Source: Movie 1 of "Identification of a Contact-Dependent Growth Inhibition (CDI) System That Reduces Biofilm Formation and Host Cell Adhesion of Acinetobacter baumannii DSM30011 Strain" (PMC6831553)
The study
CDI systems deliver the C-terminal toxin domain (CT) of a large surface protein, CdiA, into neighbouring bacteria; a matching immunity protein, CdiI, protects the producer. The authors found two such systems in this strain and made each CT domain inside Escherichia coli to learn what it does there.

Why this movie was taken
To follow the chromosome while E. coli MG1655 makes CdiA2-CT, without its immunity protein, from an arabinose-inducible plasmid. Red is HU-mCherry (hupA-mcherry at its own locus); HU binds DNA non-specifically, so the red signal reports the overall layout of the nucleoid. It is overlaid on a greyscale phase-contrast image. Single panel, wide-field, 100x objective. Cells are in a microfluidic chamber at 37°C with medium containing 1% arabinose. Printed clock runs from 0 to 190 min; methods give one image every 10 min. Scale bar 5 µm. A companion movie shows cells that also make CdiI2.

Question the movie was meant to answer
Do nucleoid organisation, cell shape and cell division change after CdiA2-CT is induced, and if so, how and when?

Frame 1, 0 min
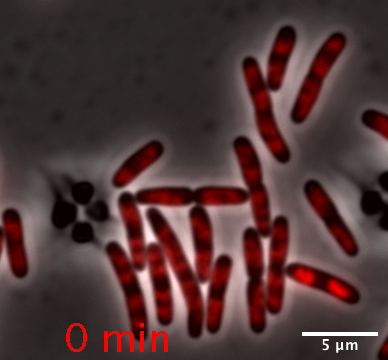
These E. coli are growing rods whose chromosomes are folded into nucleoids with no membrane around them. HU-mCherry coats the DNA, so its signal maps where the chromosome lies. Normally, replication and segregation pull sister chromosomes apart along the cell. The FtsZ ring then constricts in the DNA-poor gap between them, placed there by the Min system and nucleoid occlusion. Arabinose now drives production of CdiA2-CT inside the cells, bypassing delivery by a neighbour, and no CdiI2 is present to neutralise it. The experiment therefore asks whether the toxin disturbs this coupling of chromosome, growth and division.

At clock zero, most cells look like a healthy, unsynchronised population. The rods are roughly 4 to 9 µm long, and HU fills much of the cell body in broad lobes, leaving DNA-poor poles and gaps. Several cells have separated nucleoids, and a few are pinched at mid-cell between them, so segregation and division were working up to this point. One cell differs: its HU sits in two compact, much brighter masses. It may already be responding to leaky or early toxin expression, or it may simply be a stressed or high-HU variant; one frame cannot tell. The rest provide the baseline.

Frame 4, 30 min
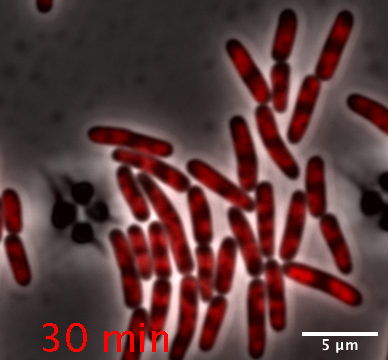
The population is still growing and finishing division cycles, so CdiA2-CT has not yet visibly uncoupled the chromosome from division. Most rods present at the start have split into two daughters. Cells already pinched separated first, while others, including the longest rod, constricted and divided only by 30 min, so new septa were still being completed after the clock started. The 20 min image repeats the 10 min one, so timing between 10 and 30 min is not resolved. HU remains in broad, often multi-lobed nucleoids on both sides of the new septa, with DNA-poor poles, as expected if sister chromosomes cleared the division plane.

This lag probably reflects arabinose uptake, CT synthesis and the time needed for damage to build up; normal HU layout cannot show that the toxin is absent.

The high-HU cell grows slowly: it has not divided and lengthens only from about 5.3 to 5.8 µm. Its two separate masses dim somewhat while its total HU signal hardly changes. No neighbour has adopted its compact pattern, which favours a pre-existing, slow-growing outlier, though an early responder remains possible.

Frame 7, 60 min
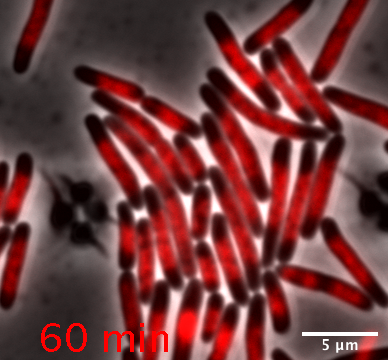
The cells now show the first clear population-wide response: between 40 and 50 min, nucleoid segregation reverses and division becomes uncoupled from growth. At 40 min many rods still have HU-poor mid-cell gaps. By 50 min HU runs continuously across those gaps and retreats from the poles, so separated nucleoids have apparently come back together rather than just failing to part. At 60 min one central mass flanked by long DNA-poor ends is the common pattern.

Growth continues, with many undivided rods reaching about 8 µm, although a few cells still split. This makes a general shutdown of protein synthesis unlikely. DNA damage by CdiA2-CT is a plausible cause: in E. coli, broken DNA induces SOS, whose SulA blocks FtsZ, and RecA and RecN can draw sister chromosomes together. Neither SOS nor breakage is visible here.

One cell near the edge of the group has condensed its HU into a very bright, compact mass. The earlier outlier instead dims and keeps separate lobes, making it an unlikely early responder.

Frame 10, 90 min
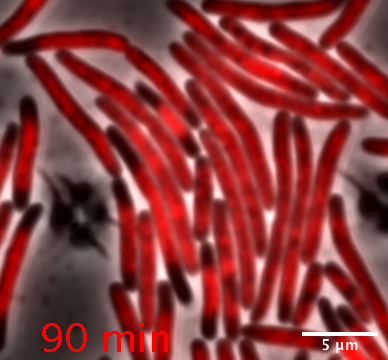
The chromosome now passes from a condensed to a dispersed state, while growth continues without division in most cells. HU spreads out of its central masses into the formerly DNA-poor ends, partly by 70 min and nearly to the tips of many rods by 80 to 90 min. The signal is faintly granular, with no segregated lobes. Compact cells in the same packed group keep sharply dark ends, so neighbouring glare cannot explain the spread. Either the nucleoid has unfolded through the cell, or damaged DNA is being degraded (in E. coli, RecBCD digests broken ends) and HU is left unbound; HU alone cannot separate these. New HU probably helps to fill the ends, because the signal summed along one rod rises faster than its length.

That rod lengthens from about 8 to 13.5 µm without constricting or widening, so wall synthesis continues while septation is blocked, consistent with SOS.

The response is uneven: a short rod mid-group brightens and stays compact. The two-lobed outlier divides by 80 min, so it probably makes little active toxin.

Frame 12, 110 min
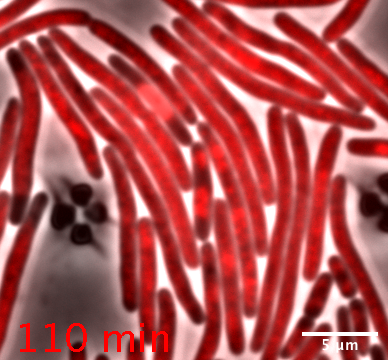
Most of the remaining compact cells now join the dispersed state, so condensation looks like a stage most cells pass through at different times rather than a separate fate. Several dark-ended rods, including a long one mid-group, let HU spread toward their tips by 100 min. Overlay contrast was raised at that image, but the ends also brighten relative to the cell's own centre. The short bright rod still confines its HU centrally between HU-poor ends.

Dispersal does not stop growth. The long mid-group rod extends from about 12.5 to 19 µm by 100 min and 21 µm by 110 min without constricting, and one late-dispersing rod at the group's edge from about 7.5 to 11 µm. The first of these steps is so large that the true interval may exceed 10 min. Some rods that dispersed earlier add little, possibly because a lost or unreadable chromosome is beginning to limit synthesis.

In a few cells HU gathers again by 110 min, as bright patches along the rod rather than one central mass. These could be surviving DNA recompacting, early repair, or HU clumping on fragments.

Nearby short cells keep lobed nucleoids and divide, so the medium and imaging still permit division. They probably carry little active toxin.

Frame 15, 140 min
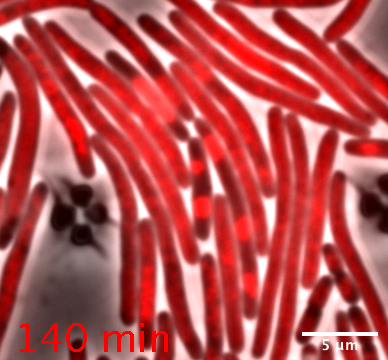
In a minority of damaged cells, HU gathers into compact bodies, turning the bright patches of the last note into a sustained state. In a short rod mid-group and its longer neighbour, irregular clumps merge by 120 min, become smooth masses spanning the cell width by 130 min, and persist at 140 min. The intervening cytoplasm darkens, so HU is redistributed rather than simply increased. Surviving DNA may be recompacting; blocked translation also compacts nucleoids in toxin-free E. coli (PMC4488752), and HU clumping on fragments remains possible.

These two cells barely lengthen and show no constriction between masses, despite apparently DNA-poor gaps. Nucleoid occlusion alone is therefore unlikely to explain their division block; SulA or failing metabolism could.

Most filaments keep dispersed HU. Many hardly grow, though one near the left pillar lengthens from about 11 to 13 µm. Another filament on the outer side of that pillar swells, from about 1.2 to 1.45 µm wide, while its neighbour keeps its width, so its wall may be weakening. The bright central rod still keeps its HU-poor ends, so dispersal is not inevitable. Short cells nearby still separate and keep lobed nucleoids.

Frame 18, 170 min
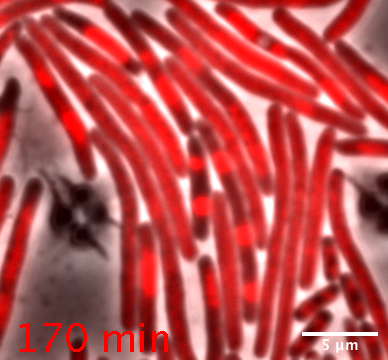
Recompaction spreads to more filaments, one swollen cell apparently bursts, and elongation has nearly stopped in most damaged cells. In the filament beside the left pillar, uneven HU patches sharpen into two smooth masses by 150 min and then hold their places. A rod below that pillar gathers its granular HU into one long body over the same 10 min. A filament at the upper right turns from dispersed to several clumps by 150 min, which round up by 160 min; the nearest two then merge by 170 min. These filaments barely lengthen and form no septa in the HU-poor gaps.

The swollen filament beyond the left pillar vanishes between 140 and 150 min, leaving thin strands and a diffuse HU haze. Lysis is the likeliest reading, though it could have lifted out of focus.

Failing translation could let surviving DNA compact, but many stalled filaments keep HU dispersed, so growth arrest alone is not enough. They may retain less intact DNA. The upper-right filament gains a pale spot between HU blocks by 160 min, possibly local envelope damage.

The bright central rod, shifted and now clearly visible, still has sharply HU-poor ends. Short neighbours keep lobed nucleoids and still separate.

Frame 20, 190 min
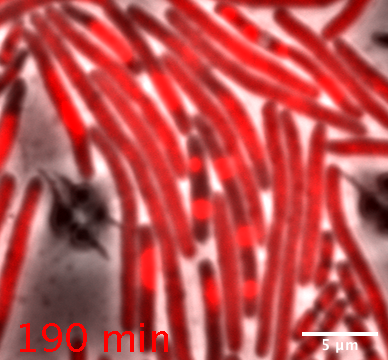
Damaged chromosomes keep rearranging after growth has nearly stopped, so the compact state is not simply frozen. Beside the left pillar, the filament's two HU masses stay apart until 180 min, then a continuous HU body bridges them by 190 min. The upper-right filament does the opposite: the elongated mass beside its persistent pale spot resolves again into the two rounded bodies it had at 160 min, so such mergers can be reversible. The masses in the rod below the pillar and in the short rod mid-group largely persist. Fusion, splitting and rounding would suit DNA no longer held extended by links to active transcription, translation and membrane insertion, but repair or HU clumping on fragments remains possible.

Most long filaments keep dispersed HU, barely lengthen and form no septa, so no population-wide recovery appears. The bright central rod still has HU-poor ends. Meanwhile, short cells at the lower right become more numerous and crowded, with lobed nucleoids and constrictions; continued division there probably reflects little active CdiA2-CT, through plasmid loss, mutation or weak induction.

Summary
In growing *E. coli*, chromosome segregation clears mid-cell of DNA, and FtsZ can then constrict there. CdiA2-CT, made without CdiI2, disrupts this coupling in stages. From 0 to 30 min the cells grow and divide with lobed nucleoids. Between 40 and 50 min separated nucleoids rejoin, and by 60 min HU-mCherry typically marks one central mass between DNA-poor ends. From 70 to 110 min HU spreads through most cells, while wall synthesis continues without septation and makes filaments, one about 21 µm long. From about 110 min HU gathers again in some filaments, forming smooth masses by 130 to 140 min and in more cells by 190 min, as elongation nearly stops. One filament swells and apparently lyses between 140 and 150 min. A small group of short cells keeps lobed nucleoids and dividing. DNA breakage would explain the sequence: SOS could block FtsZ, RecA and RecN could draw sisters together, as after ciprofloxacin (PMC12462666), and degradation could release HU. This movie measures none of these steps; the companion RecA-GFP movie shows many foci appearing between 20 and 30 min and elongated bundles later, which fits DNA damage without proving breaks.

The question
Yes: all three change after induction. At 0 to 30 min nucleoids and division look normal. At 50 to 60 min nucleoids merge centrally and most division stops. By 90 to 110 min HU is dispersed and most cells are filaments of roughly unchanged width. From 140 to 190 min part of the population recompacts its HU without forming septa, and no general recovery appears. In the CdiI2 companion movie most cells stay short, keep lobed nucleoids at least to 110 to 130 min and keep dividing, so the change depends on active toxin. The order is clear, but the 20 min image repeats the 10 min one and growth roughly doubles in the 90 to 100 min step, so times between may be off by about 10 min. HU cannot distinguish decondensed from degraded DNA, and the movie does not establish the mechanism.

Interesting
First, short cells at the lower right keep dividing among arrested filaments, and by 190 min are shorter than most starting cells. Some can be followed back to the initially condensed two-lobed cell, which lengthened only from 5.3 to 6.5 µm in the first 60 min, divided by 80 min, and whose daughters divided again by about 100 to 110 min. Slow growth at induction may have spared it, which is a guess; weak induction, plasmid loss or mutation could also explain it. A co-expressed fluorescent reporter, longer lineage tracking, and plasmid sequencing with re-induction would tell.

Second, HU-poor gaps between recompacted masses form no septa from 130 to 190 min, so nucleoid occlusion alone probably does not block division. I am fairly sure of the pattern, not its cause. FtsZ-GFP in *sulA*+ and Δ*sulA* cells, with a membrane-potential dye, would separate SOS from energy failure.

Third, stalled filaments differ: some recompact HU, even fusing or splitting masses, while others keep it dispersed. Retained DNA may decide this, which is a guess. DNA staining, labelled loci and a *recB* mutant would test it. In toxin-free cells chloramphenicol compacts nucleoids, whereas rifampicin expands them after a brief contraction (PMC4488752), so comparing both drugs with these masses would show whether lost translation could produce them.

